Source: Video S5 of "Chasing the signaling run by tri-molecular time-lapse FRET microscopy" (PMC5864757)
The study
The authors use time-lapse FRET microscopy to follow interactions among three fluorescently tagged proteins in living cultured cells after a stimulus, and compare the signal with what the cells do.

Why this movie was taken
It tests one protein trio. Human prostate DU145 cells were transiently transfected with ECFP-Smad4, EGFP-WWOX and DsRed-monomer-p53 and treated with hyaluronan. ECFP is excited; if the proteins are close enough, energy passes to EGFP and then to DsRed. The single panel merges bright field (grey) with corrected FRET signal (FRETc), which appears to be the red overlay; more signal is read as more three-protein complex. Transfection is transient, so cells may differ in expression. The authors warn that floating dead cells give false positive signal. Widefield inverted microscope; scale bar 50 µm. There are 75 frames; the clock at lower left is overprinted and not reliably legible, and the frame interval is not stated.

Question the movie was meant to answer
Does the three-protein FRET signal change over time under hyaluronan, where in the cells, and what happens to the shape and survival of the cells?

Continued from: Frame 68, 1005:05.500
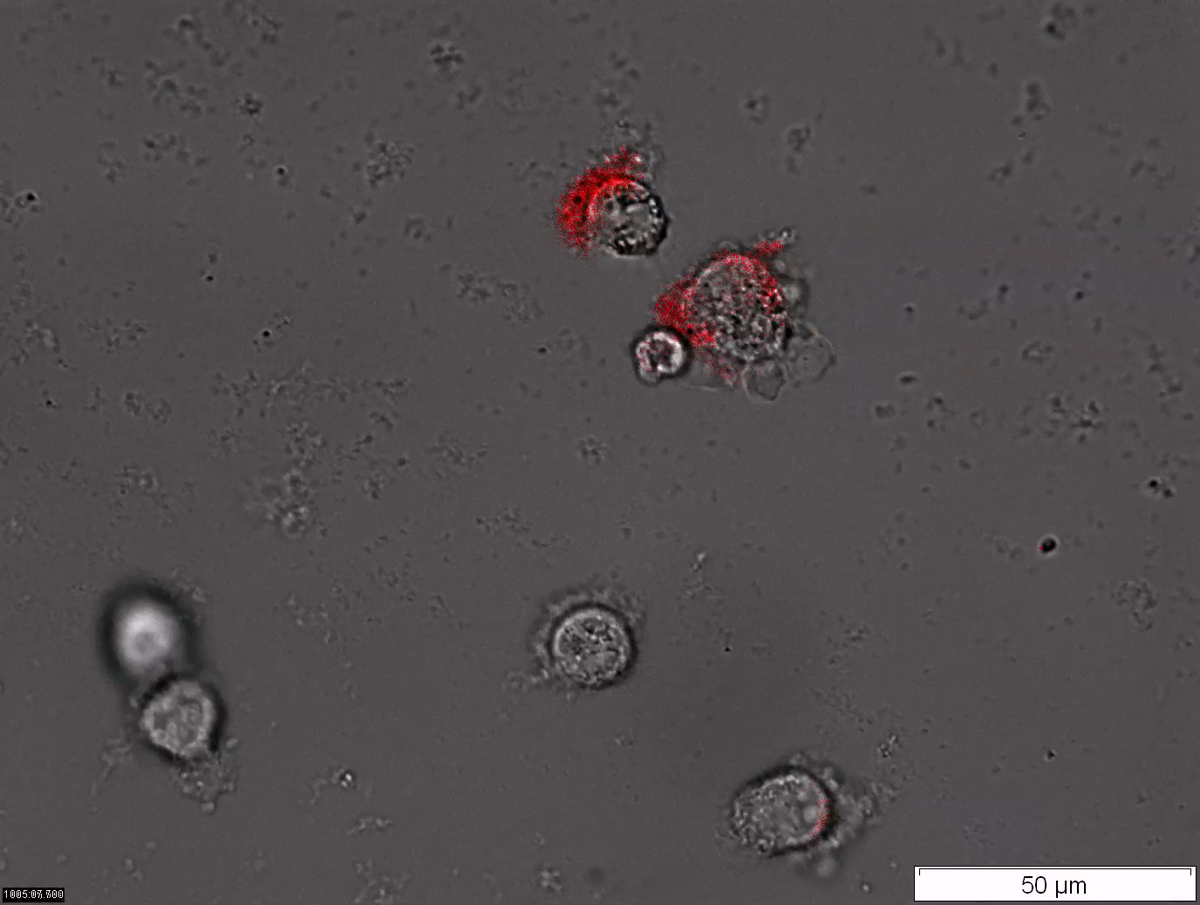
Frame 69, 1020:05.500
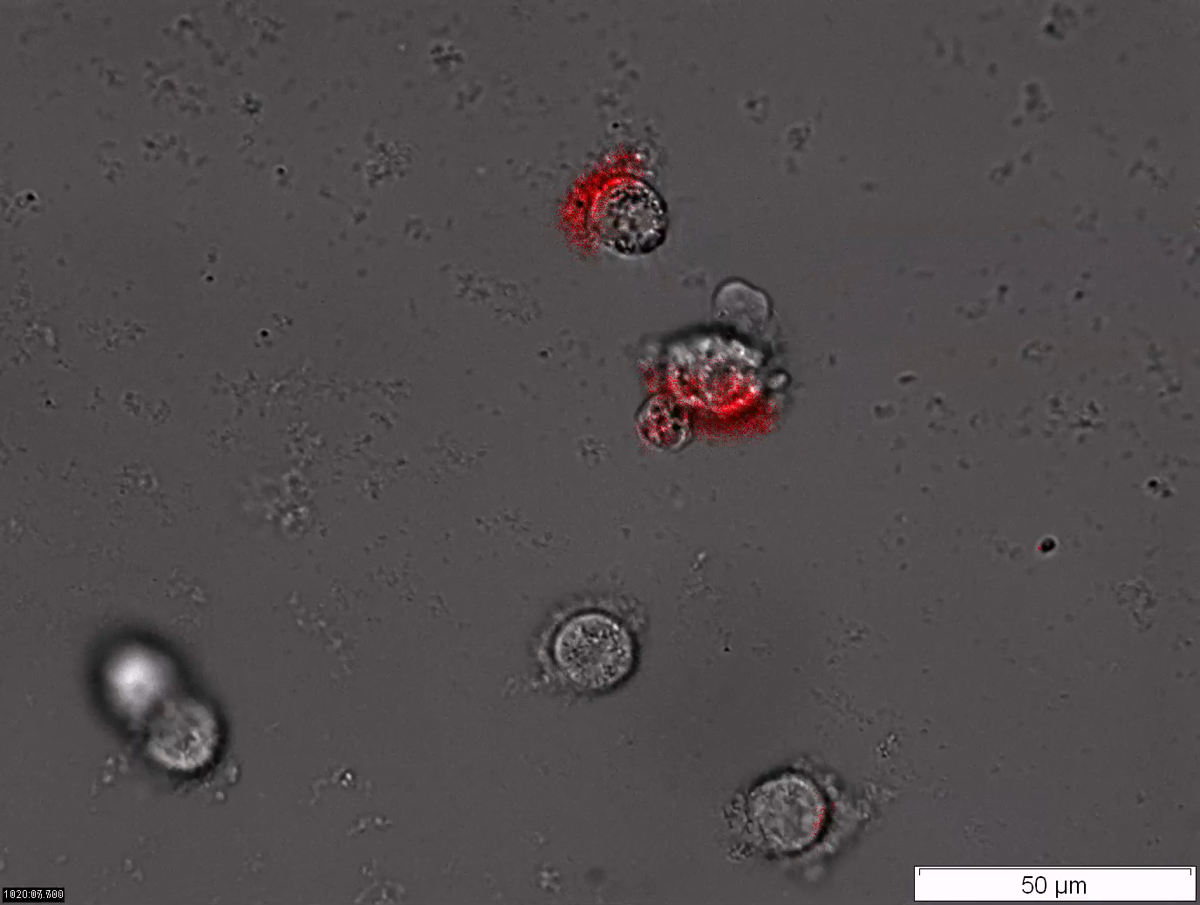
The larger labelled cell shifts about 12 µm away from its smaller neighbour, carrying its dense lobe and Smad4-WWOX-p53 signal with it. The other cells and the substrate hold position, so this is the cell's own movement; it probably lost part of its attachment and swung or slid to a new position, since its rounded, raised body does not look like that of a crawling cell. FRETc now concentrates in the body and a fan on the side facing the movement. That is further evidence against a stuck fragment, though tilting could have exposed this region. The dense lobe gains speckled FRETc around dark, vacuole-like spots, while a large pale bleb on the side facing the neighbour has none, as expected if it holds mostly dilute fluid.

The smaller cell keeps its fringe signal but its body becomes more uniformly granular, another likely reversible change. The formerly tethered cell rounds further with its crescent unchanged. A dark particle away from the cells also shows a trace of FRETc, so signal that weak needs caution. The stacked pair overlaps more, without evident FRETc.

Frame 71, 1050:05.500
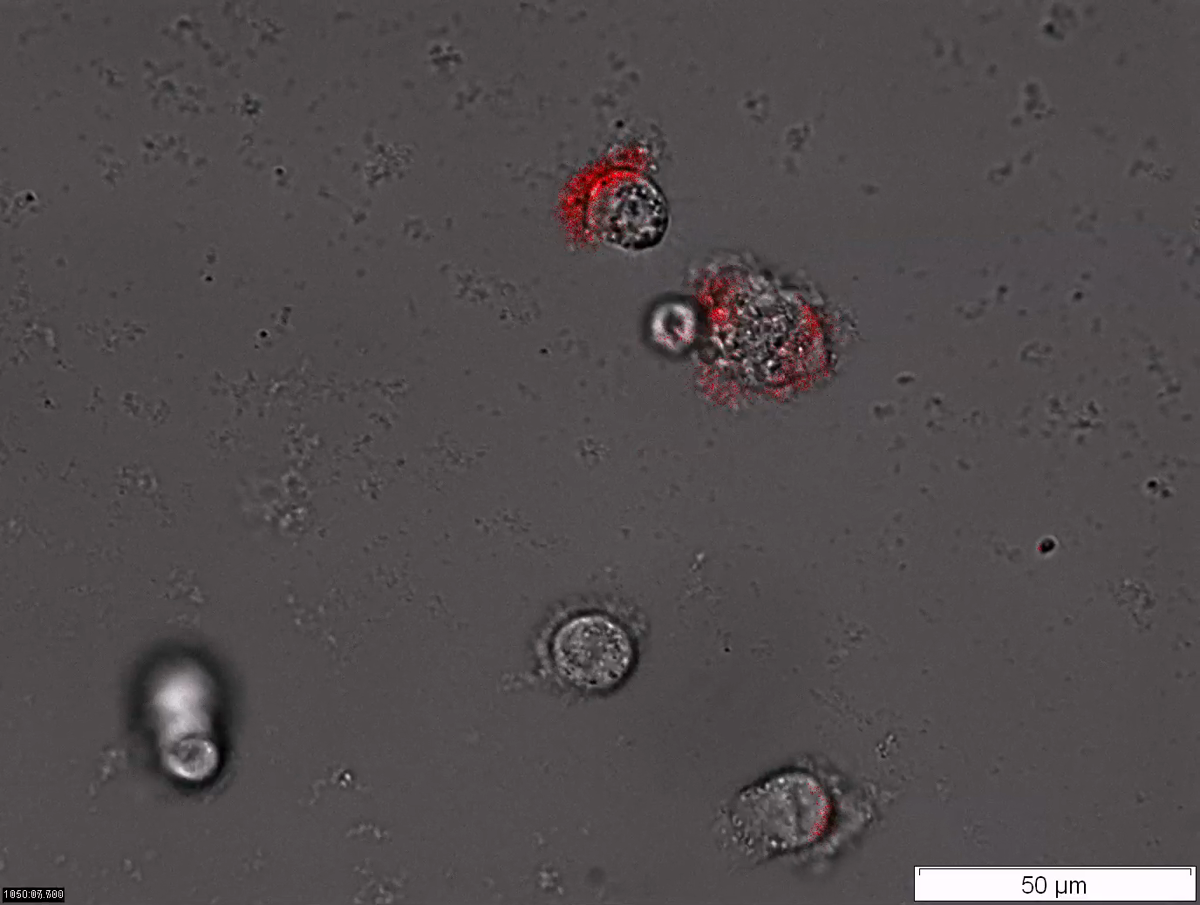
The larger labelled cell swings back toward its smaller neighbour and then sideways, so its previous departure was not directed migration but movement on a loose attachment. Its FRETc falls to traces during this movement while the smaller cell's fringe stays strong. A shared loss of detection cannot explain that dip; tilting or lifting out of focus probably does, though transient separation of the Smad4-WWOX-p53 complex would also fit. FRETc then partly returns as patches around the rim of a broader, granular body, still without clear nuclear accumulation. The large pale bleb disappears and small blebs crowd the margin, while the dense lobe moves round the cell and becomes refractile, probably lifted above focus, with little FRETc left.

The formerly tethered cell's crescent fades and returns stronger as the opposite side bulges outward, perhaps a broad bleb or renewed spreading. A dark internal line now sets off the smooth zone beneath the crescent from the granular interior, perhaps a fold or the edge of a clear compartment; no furrow accompanies it. In the stacked pair, the lower cell shows a smaller outline as its partner swings over it; overlap or tilting remains likelier than sudden shrinkage.

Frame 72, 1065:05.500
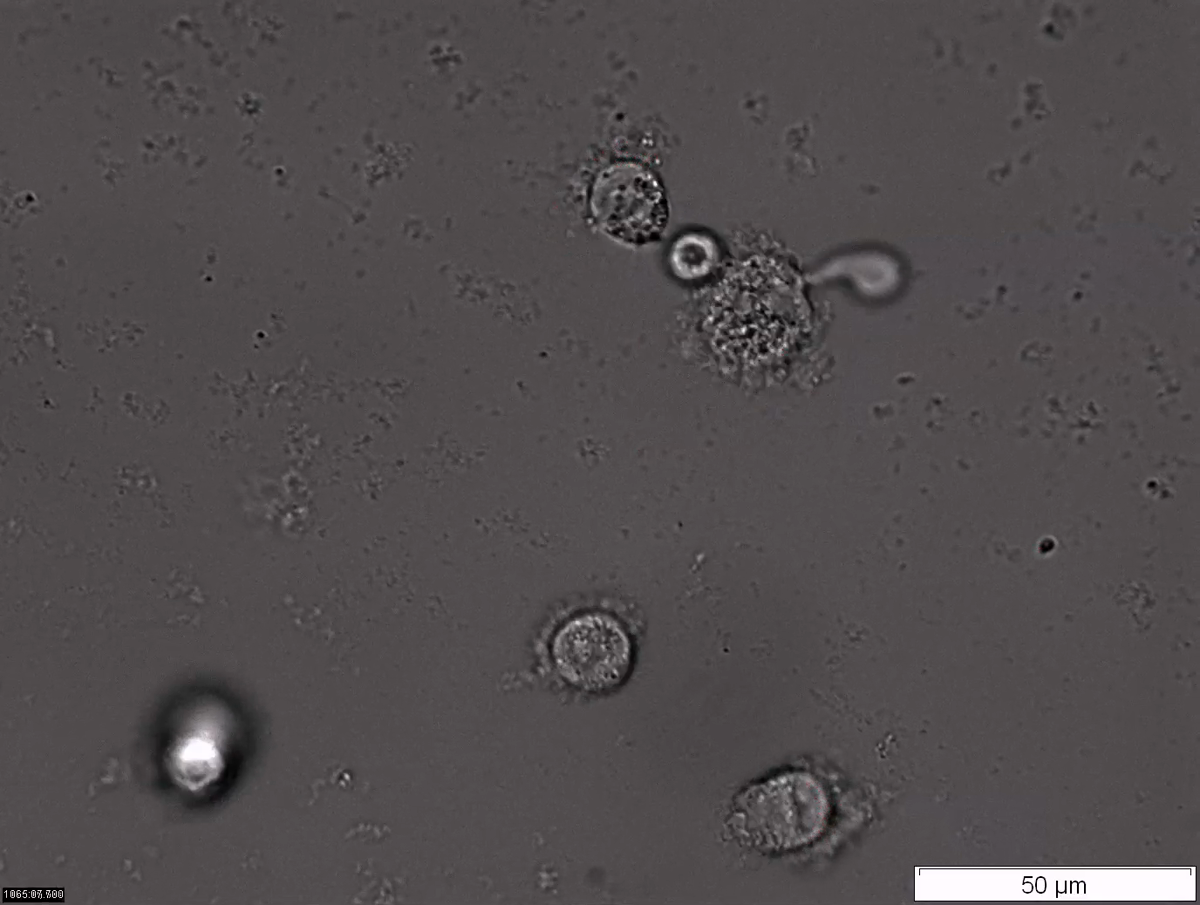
All the cells lose their Smad4-WWOX-p53 FRETc within a single interval, even the smaller labelled cell's strong fringe, the formerly tethered cell's crescent and the trace on the dark particle. Because the particle, which has no reason to follow cell signalling, goes dark too while the substrate stays sharp, a drop in fluorescence detection or correction is likelier than every complex separating at once. The smaller cell's granular fringe is still partly visible, so that cytoplasm has not simply been shed.

The larger cell pushes out a teardrop-shaped protrusion nearly 20 µm long on the side away from its neighbour. Its narrow neck and swollen, out-of-focus tip suggest cytoplasm squeezed through a weak spot by a contractile cortex. The refractile lobe shifts round to lie between the two cells, still against the larger body, which remains densely granular and fringed with small blebs. The smaller cell's body looks paler and more open, another likely reversible change.

In the stacked pair, the upper cell swings further over its partner, again shortening the pair's outline.

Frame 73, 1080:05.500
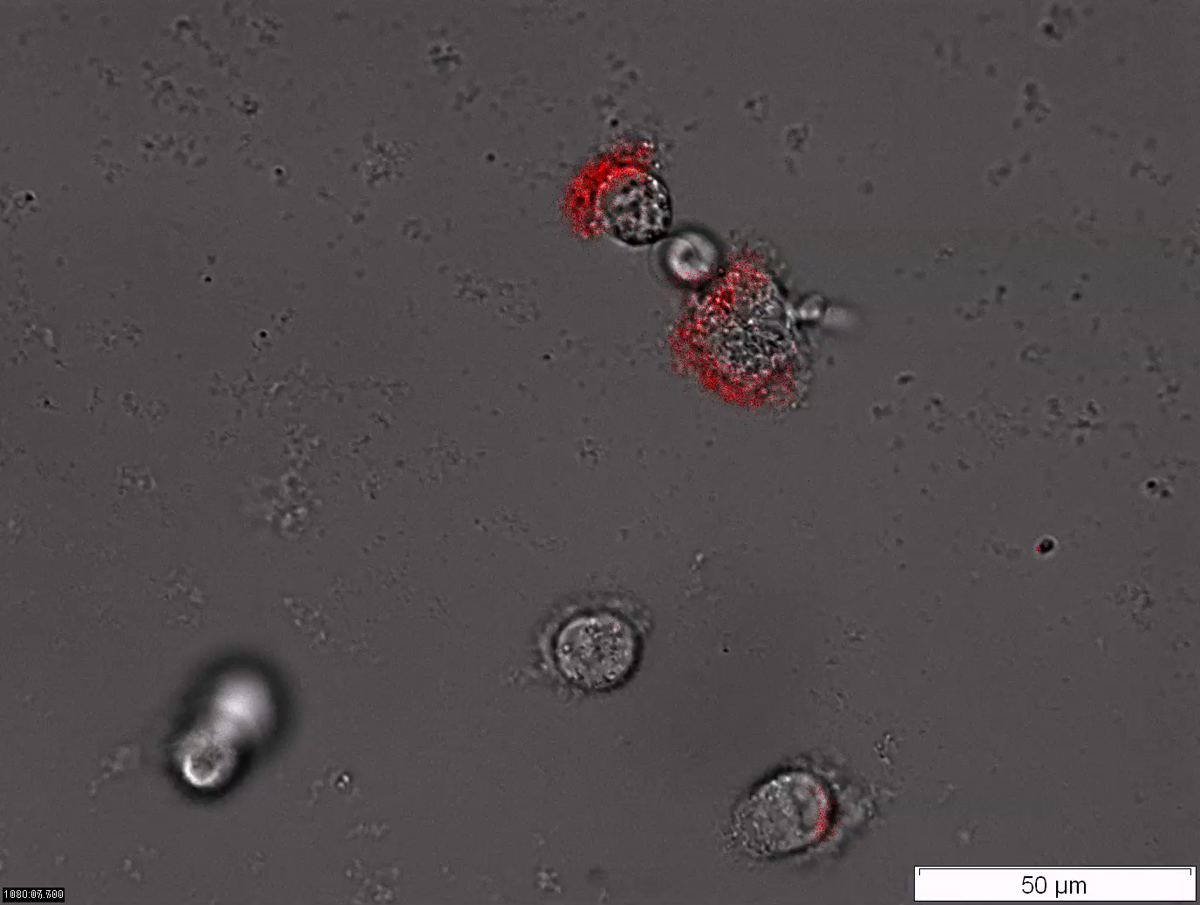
All the labelled cells regain Smad4-WWOX-p53 FRETc within one interval, and so does the dark particle. That strengthens the case that the blackout was a detection or correction failure and that the complexes had not come apart. Signal returns to the smaller cell's outer fringe and the formerly tethered cell's crescent, the same places as before, so the cells probably kept their labelled proteins there throughout.

The larger cell now shows FRETc in a broad, speckled peripheral fan and in patches near the dense lobe, while much of its granular centre stays dark, again giving no sign of nuclear accumulation. It has pulled back most of its teardrop protrusion, leaving small, bead-like blebs, as a contractile cortex would do when refilling the weak spot. The dense lobe remains beside it with a trace of FRETc at its edge.

In the stacked pair, the upper cell swings outward, yet the lower cell still looks compact, so overlap alone does not explain its smaller outline; tilting or real shrinkage remains possible.

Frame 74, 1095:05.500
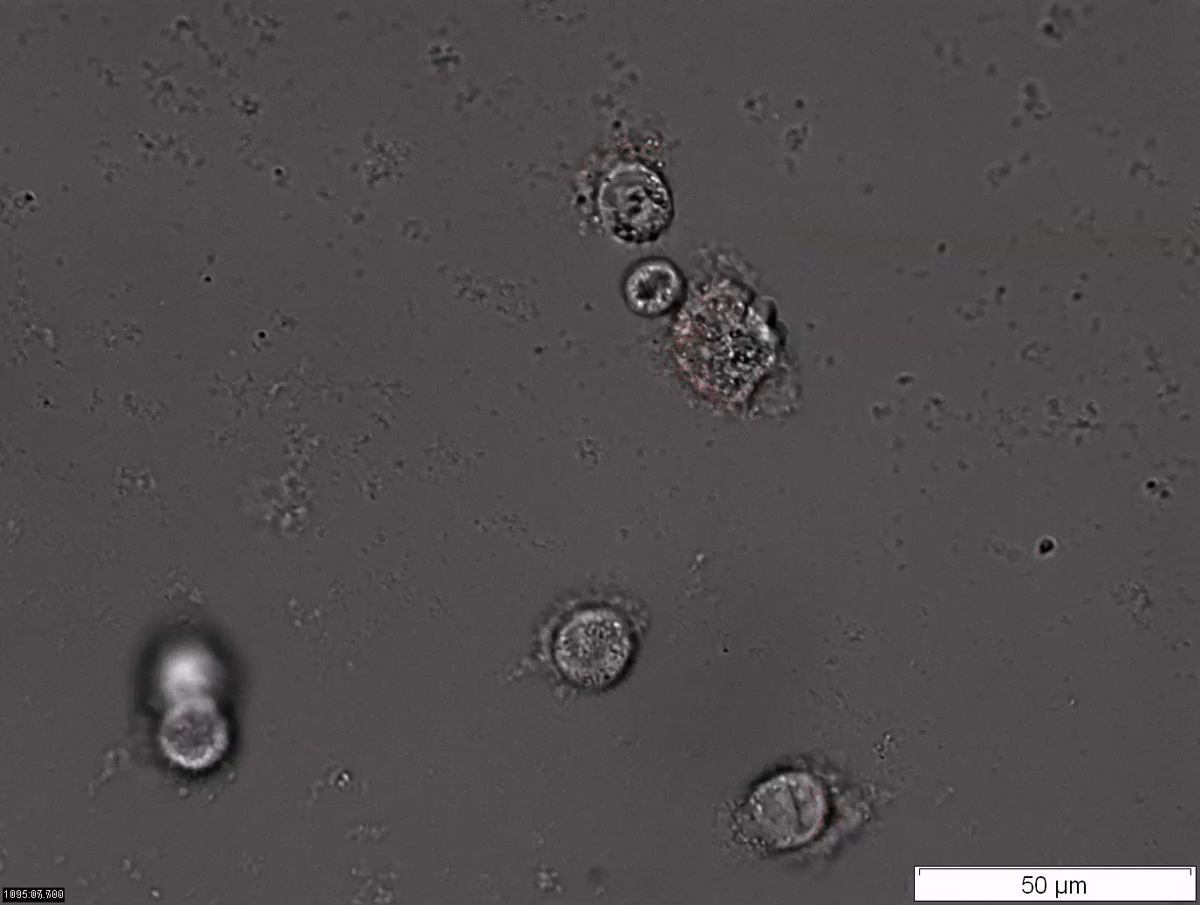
All the labelled cells lose most Smad4-WWOX-p53 FRETc again within one interval. Traces remain in the larger cell's body, the smaller cell's fringe and the formerly tethered cell's crescent, while the dark particle loses nearly all its signal too. This repeats the previous blackout, so a detection or correction drop remains likelier than complexes separating everywhere at once. The smaller cell's granular fringe is still there without its signal.

The larger cell absorbs or hides the last of its teardrop protrusion and keeps a knobbly, blebbing margin, consistent with continuing cortical contraction. Its dense lobe moves about 9 µm, mostly around the smaller cell, and ends only 2–3 µm farther from it, with a narrow gap opening between them, while still touching the larger body. The lobe also sharpens into a smooth-edged sphere, so it probably sank toward focus on a flexible connection; complete separation cannot be excluded.

In the stacked pair, the upper cell swings round and the lower one again looks broad above beaded attachments, so tilting, rather than the shrinkage I left open, explains its compactness. The formerly tethered cell keeps its internal line, now longer and darker, between the smooth zone under the crescent and the granular interior. With no furrow or constriction, a fold or compartment edge is likelier than division.

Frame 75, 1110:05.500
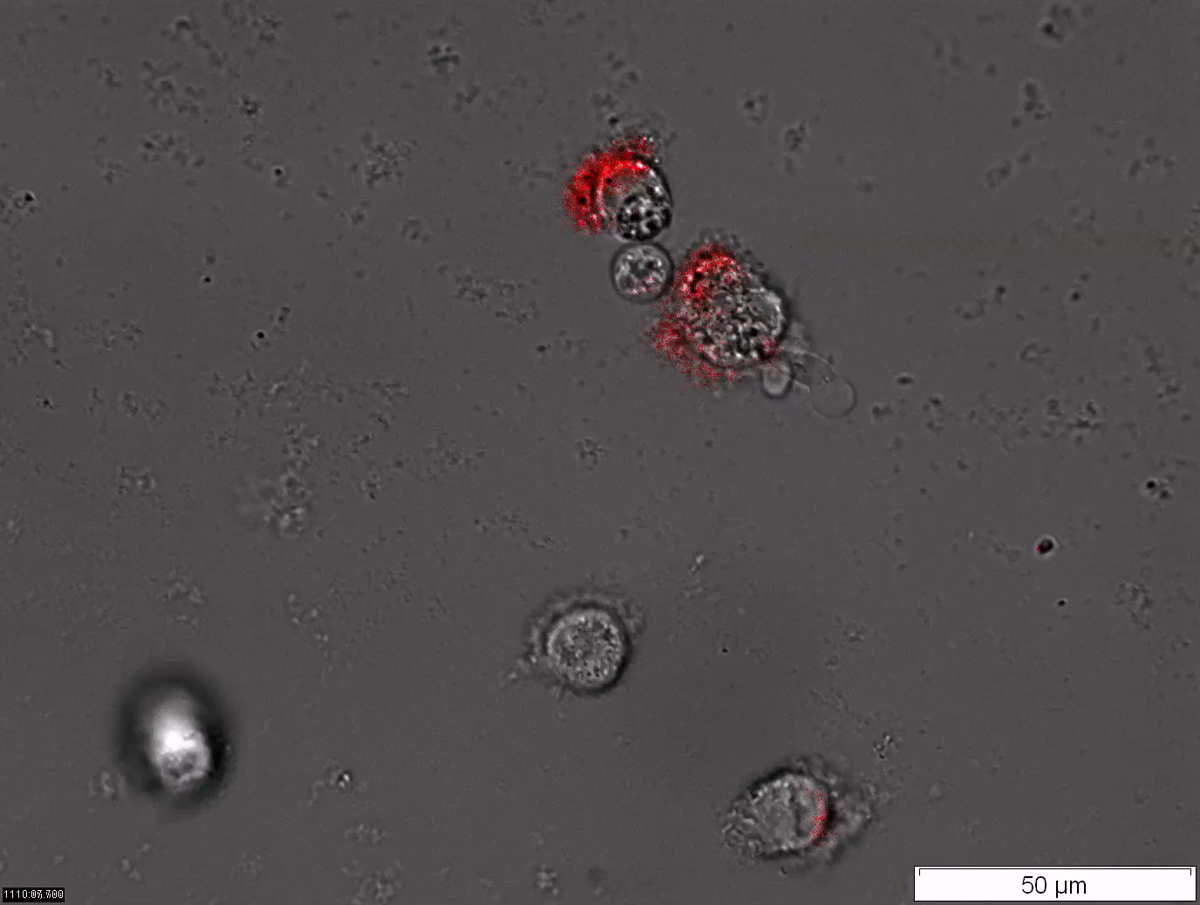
The labelled cells regain strong Smad4-WWOX-p53 FRETc together within one interval, and so does the dark particle, so the last low was again probably a loss of detection or correction. The signal fills the smaller cell's fringe plus an arc against its body, and the larger cell's peripheral fan on the side facing the lobe, still without clear nuclear accumulation.

The larger cell pushes out a small rounded bleb and a thin-walled one reaching about 15 µm, both on the side away from its neighbour and largely FRETc-negative, as contractile cortex would do with dilute fluid. Its dense lobe moves back against the smaller cell and now barely meets the larger body, so separation becomes more plausible; traces of FRETc remain inside it.

The smaller cell's interior divides into a pale zone and a dark, vacuole-like cluster. The formerly tethered cell regains its crescent and keeps its internal line, though fainter, with no furrow beside it, so a stable fold or compartment edge remains likelier than division. The stacked pair shifts, overlaps and blurs, probably lifting on its loose attachment.

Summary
In other work, hyaluronan acts through Hyal-2 to recruit WWOX and Smad4, and an overexpressed Smad4/Hyal-2/WWOX complex kills cells (PMC5386674). Here, FRETc reports Smad4, WWOX and p53 coming close together. The clock advances 15 units per frame, probably minutes.

At 0, two touching cells carry weak, speckled cytoplasmic FRETc. It rises by 60, then swings repeatedly, with near-total losses in both cells at 375, 420, 480, 570, 780, 1065 and 1095, among others, each followed by recovery. Between losses, the larger cell's peaks show no clear trend after 150, while the smaller cell's climb from about 660 to roughly three to four times their early height. The signal first occupies the larger cell's body and flank, later mainly peripheral cytoplasm in both. From about 870–900, a formerly tethered, rounded cell shows a faint crescent that strengthens.

The larger labelled cell begins blebbing by 45–60, extends winding protrusions by 135 and rounded lobes by 285; its partner changes from about 435, and they separate around 630. The larger cell keeps remodelling to the end, probably through contractile cortex squeezing cytoplasm through weakly anchored membrane. The tether lets go at one end at about 60–75 and has recoiled by 90; both its cells are rounded by 570. The stacked pair swivels on loose attachments. Stress and poor adhesion are widespread, but no cell clearly dies.

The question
The movie answers partly. FRETc changes and is stronger in many late frames (1020, 1110) than at 0, mainly in peripheral cytoplasm, without clear nuclear accumulation. A steady rise in complex is not shown: losses within one interval are followed by equally fast recovery. At 1065–1110 a cell-free particle dims and recovers with the cells, so those swings are probably detection or correction effects. At 1035, by contrast, the larger cell dims strongly while its neighbour and the particle hold, so some changes belong to a cell or its tilt. Rising expression or false signal could also explain the late gain.

Labelled cells round, bleb and separate, but unlabelled cells also round, and one blebs. The movie itself has no untreated, binding-deficient or viability controls, so it cannot assign the cause. A related report on this trio in DU145 cells found blebbing from about 1.5 hours after hyaluronan without death, loss of signal with dominant-negative WWOX or p53, and no signal from free fluorescent proteins (PMC5386674). The early blebbing and lack of clear death here agree with it.

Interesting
1. The smaller cell's signal sits in a granular fringe outside its rounded body (1020, 1110), returning there after losses. Cytoplasm left attached during rounding may retain the complex, although dying material can give false signal. The location is fairly certain, its meaning is not. Confocal imaging with membrane and viability dyes, plus acceptor bleaching, would test this.

2. Large pale blebs lack evident FRETc, while the dense lobe contains some (825, 1020). The blebs may fill with dilute fluid while protein-rich cytoplasm stays behind. Confidence is moderate, since thin blebs could fall below detection. A free fluorescent protein, imaged with each tag separately, would distinguish exclusion from thinness.

3. The larger labelled cell blebs for about a thousand clock units without clear fragmentation, suggesting prolonged cortical stress rather than rapid apoptosis. Its pale blebs come and go, unlike the single, released nuclear bubble described for bubbling cell death with the Smad4/Hyal-2/WWOX trio (PMC5386674). The blebbing is certain, the interpretation moderate. ROCK or myosin inhibition, with caspase and membrane-integrity reporters, would test it; matched untransfected and untreated cells would show whether expression or hyaluronan matters.

